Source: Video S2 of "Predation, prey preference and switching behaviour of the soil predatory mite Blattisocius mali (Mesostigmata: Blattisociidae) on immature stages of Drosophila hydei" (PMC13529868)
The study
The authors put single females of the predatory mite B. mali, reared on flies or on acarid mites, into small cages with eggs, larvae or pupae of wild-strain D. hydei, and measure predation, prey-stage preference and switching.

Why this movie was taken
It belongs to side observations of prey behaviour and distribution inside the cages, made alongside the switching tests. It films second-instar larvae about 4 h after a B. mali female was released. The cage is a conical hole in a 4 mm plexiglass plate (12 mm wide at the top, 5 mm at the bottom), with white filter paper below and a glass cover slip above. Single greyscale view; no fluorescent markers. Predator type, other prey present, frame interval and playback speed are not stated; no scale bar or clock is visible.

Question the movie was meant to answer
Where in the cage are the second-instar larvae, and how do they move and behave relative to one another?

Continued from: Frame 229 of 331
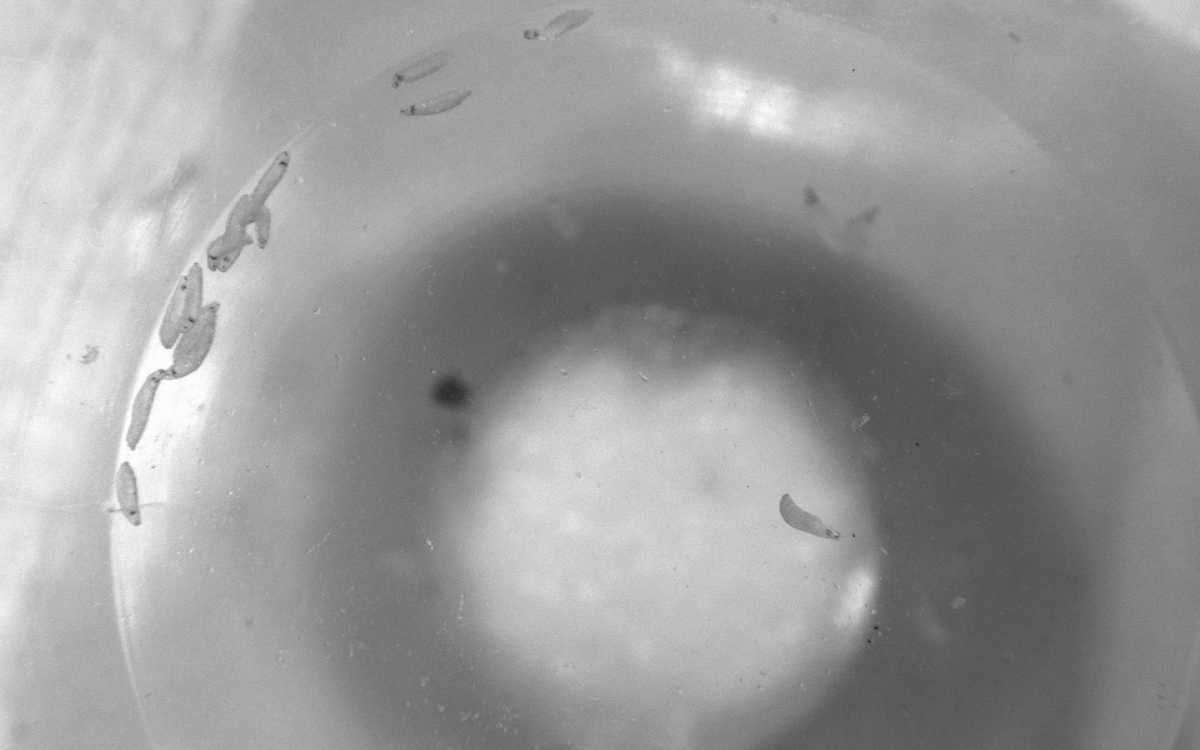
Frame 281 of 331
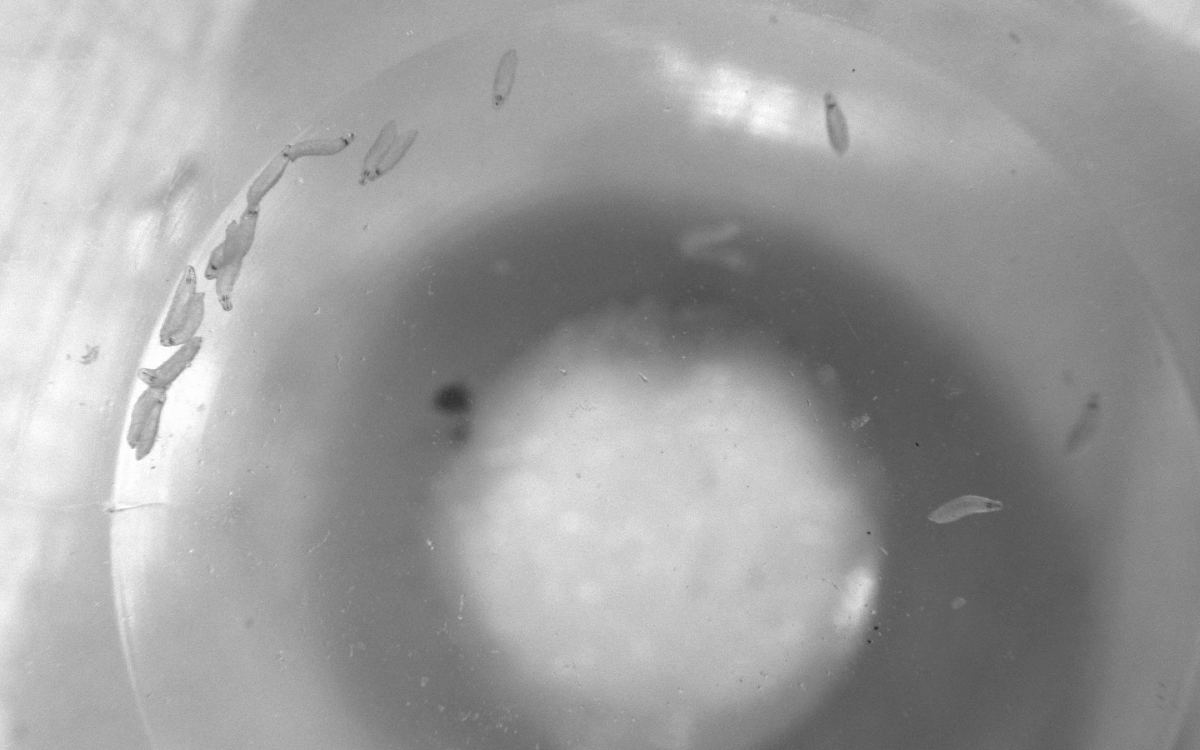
The rim aggregation keeps its site but changes form again: its upper end has grown into a single head-to-tail file, while the larvae below remain bundled. The file is built by steering. As the top larva crept away, a larva hanging from the bundle with its head the other way swung round, touched the leader's rear near frame 260 and straightened in line behind it; a third then brought its head to the second's rear. This is the best evidence so far for contact-following, though larvae using the same narrow edge would also line up.

The isolated lower larva also turns right round, crawls up and comes to lie against the end bundle by about frame 270. Returning to the group rather than dispersing again fits attraction to neighbours or to the site. In that bundle a head withdraws from its neighbours and swings toward the rim, and in the middle bundle another head uncurls upward, so contacts are still being remade by local bending.

The earlier side-by-side pair from the upper rim is now closer to the file, heads toward it, after one curled its head against the other. The larva formerly above the paper has moved over the opposite wall and creeps outward, so wandering continues. The presumed mite remains nearly still, without visible pursuit.

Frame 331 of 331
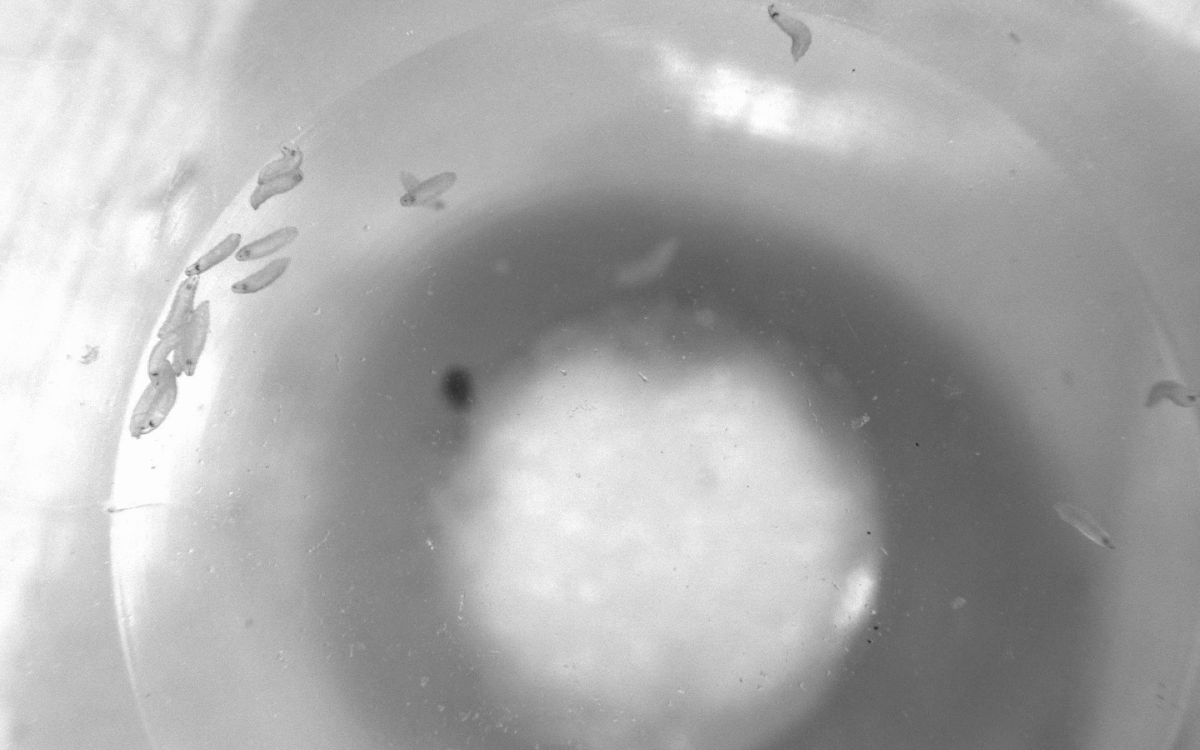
The larvae end the movie still gathered at the same stretch of rim, but as a new fission–fusion arrangement. The head-to-tail file broke up when its leader turned off inward near frame 290 and the larva behind did not follow. The follower instead stayed at the rim, and another larva soon brought its head up to its rear, then alongside. Contact-following is therefore brief, and the rim holds larvae more firmly than a moving neighbour does. Those two now lie side by side, one withdrawing an outstretched head and folding it back toward the rim.

The side-by-side pair from the upper rim has reached the edge of the group, creeping in parallel head-first. Inside the tighter lower bundle, a tucked head uncurls and straightens, opening a gap between bodies.

Away from the rim, the departed leader meets a larva coming from the upper rim head to head, then slides across it until their bodies form an X; its emerging front is blurred, so it probably passes on the deeper side. Touch is therefore neither reliably repellent nor enough to stop crawling.

Elsewhere, three larvae have moved outward, one turning its head along the upper rim, so edge-seeking or shared moisture plausibly gathers larvae without strong social attraction. The presumed mite has turned slightly in place; no pursuit is visible, leaving predator avoidance untested.

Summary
Second-instar larvae crawl by muscle-driven extension and shortening of a soft body, and steer by bending the head end. In this cage, those movements produced a loose, constantly rearranged aggregation along one stretch of the upper rim, under the cover slip. Larvae formed a curved file at frame 1, and most file members held their places through frame 10 while lone larvae crawled elsewhere. By frame 66 the file had lengthened and split. It became small clusters by frame 121, a near-continuous chain by 175, tight bundles by 229, a partial head-to-tail file by 281 and another mixed arrangement by 331. Several larvae crawled in and joined: one from low on the wall (about frames 60–120), one from over the floor (about 130), and two that had been apart and turned back (about 130–220 and 230–270). Others left, crossed under the cover slip or climbed down the wall.

The dark body is almost certainly the mite: it walks, and its shape and size match the mite seen in focus in the companion movie of first-instar larvae. It stayed beside the floor until about frame 18, walked roughly half the floor's width along the edge, came back past its start and settled by about frame 105, then made only small shifts and turns. No attack or pursuit was seen. Frame interval is unknown, so speeds and durations cannot be given.

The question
The movie answers the question partly. It shows clearly where larvae gather: mostly high in the cage, at one sector of the rim near the cover slip, with few near the paper (frames 1, 66, 229 and 331). Blurring leaves larvae deeper in the cage harder to count. It also shows movement: file members mainly bend, probe and shift locally, while lone larvae crawl and turn on separate headings (frames 1–10, 121–229). Larvae tolerate close contact, but partners change and following is brief: a file leader left near frame 290 and its follower stayed. It does not show whether larvae attract one another, share a preferred edge or avoid the mite, because there is no mite-free comparison.

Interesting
Larvae repeatedly occupied one sector rather than the whole rim, although membership changed, and several turned round and came back. A local moist film, larval residue, light or wall shape could hold them there. In *D. melanogaster*, larvae are drawn to fatty acids left where others have crawled (PMC4270068); whether *D. hydei* does this is unknown here. I am confident of the pattern, not the cause. Rotating the cage, replacing the cover slip and testing single larvae would separate these cues.

The mite became nearly stationary after about frame 105, shortly after larvae had passed close by in the projected view, probably at a higher level. It could be resting, satiated, waiting for prey or unable to detect larvae above it. The reduced movement is clear; its meaning is a guess. In another fly, *D. nigrospiracula*, larvae pupate away from the cues of a parasitic mite (PMC10577651), so staying high could be avoidance, but this movie cannot show it. Side-view filming of starved and fed mites, with larvae at known heights, and of cages without mites would test this.

Contact did not simply repel larvae. The larva curled near another's head at frame 66 had made two similar turns before that larva came near, then slid past it flank to flank; two others near frame 331 met head to head and crossed. One larva passed along a whole bundle before packing into the next. What makes a larva stay after contact is open; local crowding or a free edge are guesses. Tracking every contact at known speed, with and without an edge, would test it.

